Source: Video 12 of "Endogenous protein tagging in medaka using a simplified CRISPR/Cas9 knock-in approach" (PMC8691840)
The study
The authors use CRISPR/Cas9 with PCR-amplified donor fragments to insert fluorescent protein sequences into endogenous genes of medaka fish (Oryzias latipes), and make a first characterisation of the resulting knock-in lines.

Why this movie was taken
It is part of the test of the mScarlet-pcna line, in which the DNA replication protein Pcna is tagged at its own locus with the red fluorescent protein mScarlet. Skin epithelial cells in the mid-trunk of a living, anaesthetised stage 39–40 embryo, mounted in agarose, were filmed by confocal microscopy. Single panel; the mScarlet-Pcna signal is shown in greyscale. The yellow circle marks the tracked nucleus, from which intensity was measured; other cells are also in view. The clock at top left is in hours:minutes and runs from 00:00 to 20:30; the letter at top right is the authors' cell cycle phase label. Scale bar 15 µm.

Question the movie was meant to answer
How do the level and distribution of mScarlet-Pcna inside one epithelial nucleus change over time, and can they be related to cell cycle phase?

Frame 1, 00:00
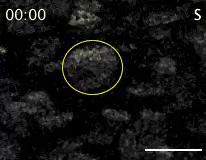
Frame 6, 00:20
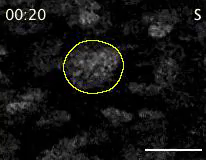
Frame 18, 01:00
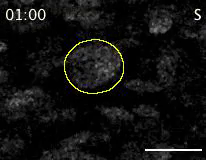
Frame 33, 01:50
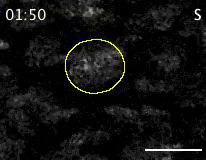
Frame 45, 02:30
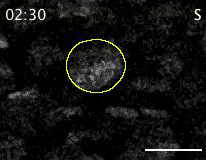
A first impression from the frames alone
About twelve hours labelled S without stable foci, with texture like the later G2 haze. Seen: until about 11:50 mScarlet-Pcna is a weak mottle whose specks do not persist, resembling the haze after 17:40. Lasting specks and foci occupy less than six hours before 17:40. Established: early S foci can be too small and numerous to resolve. Inference: the labelled S phase may include G1, a pause before replication, or an unusually long early S phase. If early S is really this long, skin epithelium at this stage replicates slowly. If not, the phase label overstates S.

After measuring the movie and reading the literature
Start of DNA copying is not pinned down
In the one fish skin cell measured, the replication marker shows no obvious lasting spots for about 12 of the 15.7 hours labelled as DNA copying, although faint lasting structure appears by about 8 hours, so when copying began is not shown by this movie.

This concerns one nucleus, and the tests that would settle its phase (EdU, a G1/S reporter, finer stacks) are absent from the paper.

Pcna gathers at sites of DNA replication. Early in S phase these are many and small; late in S they are fewer and brighter; in G2 the signal is even (established). The nucleus is labelled S from the first frame. Does it show such sites before the obvious foci?

To the eye it does not. Texture stays at about 0.22-0.25 of mean brightness until about 11:50, close to G2 (0.224), climbs to 0.44 around 15-16 h and collapses by 17:40. The authors plot this flat stretch in Fig 4D, and about 6 of their 8 other dividing cells look similar in the published traces.

The statement that early specks do not last needs correction. At 8-11.5 h the pattern carries over for 10-30 min more than in G2 in 18 of 18 analysis settings, and still does after dimming to G2 brightness. At 4-8 h the result is mixed. At 0-4 h there is an excess only when the outer nucleus is included, where early shading is strong. Some contrast is lost against each window's long-lag floor (0.125 vs 0.073 at lag 1), and a G1-labelled control cell also has a small early excess. So lasting fine structure is seen from about 8 h; that it is replication is inferred.

Absence of obvious foci is not absence of replication. Adding 150-400 faint synthetic foci to G2 frames gives values near the early nucleus, while 20-50 would stand out. Early S could be missed.

The S label is equally undemonstrated for the first hours. The source infers S from rising intensity, a rule its cited method validated with independent markers. Here the signal swings without net rise until about 5 h and then steps up, but surrounding nuclei dim and shading lessens at that time, so a focus shift could contribute. Another dividing cell declines for 250 min before rising, which hints that some were filmed from G1.

My reading, about 55%, is unresolved early S by about 8 h after an undetermined period that may include G1. A true 15-h S phase is possible (about 20%) but unsupported at 0-4 h. The paper plots the flat period without discussing it, and the difficulty of seeing first foci is already published. What remains is a caution: this movie does not give the length of S phase.

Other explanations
1. All of 0-15:40 is S, with a very long early part (about 20%). For: a few hundred unresolved foci would be hard to see; some large-mask excess at 0-4 h. Against: little or no excess in the small mask at 0-4 h.
2. S begins only at about 11:50 (about 15%). For: sharp rise in texture and persistence then. Against: persistence already raised at 8-11.5 h (18 of 18), though not proven to be replication; fine early foci are established.
3. Low signal, tilt, focus or compression explains the flat period entirely (about 10%). For: early shading and brightness swings. Against: foci are readily detected at similar brightness (54 vs 43-55), and the 8-11.5 h signal survives brightness matching.
A pause before replication cannot be told from G1. Slowing by light or mounting is untested.

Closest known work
Nearest: PMC5464964 (opened), endogenous mRuby-PCNA. It states that S onset needs the first small foci, which is hard at low resolution, that G1 and G2 both have narrow intensity width, and uses the PCNA rise checked against cyclin A2 and FUCCI. Same limitation; differs in cultured cells and an independent G1/S reference. Left as new: only that this one medaka recording carries weak persistent structure hours before obvious foci.
PMC3447815 (opened): HeLa PCNA chromobody; early/mid/late S 86/102/244 min, S 7.2 h. Same order; early S much shorter and resolved.
PMC4440926 (opened): live zebrafish PCNA chromobody; fine specks become fewer and larger, then uniform. Same order in a fish; neural cells.
PMC4448323 (abstract only): staging S from PCNA patterns.
No medaka skin S-phase duration turned up in the searches.

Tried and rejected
The first loose-mask test suggested an early excess at all hours (0.36-0.41 vs G2 0.28); at 0-4 h it shrinks in the small mask, so it is not used as evidence of replication.
Subtracting each window's own lag-12 floor narrows the 8-11.5 h contrast: lag-1 0.125 versus 0.073 in G2 (lag-2 0.147 vs 0.066).
Selecting brightness-matched pairs left 15 and 4 (0.272 vs 0.201, p=0.03); restricted to 5-11.5 h, 4 and 4, p=0.057. The dimming test replaced it.
The neighbour nucleus failed as a control: its edge dominates (0.32-0.63 at all lags).
Inside/outside fluctuations were not consistently correlated (-0.26, 0.23).
The synthetic foci were static, so they overstate persistence for a given number.

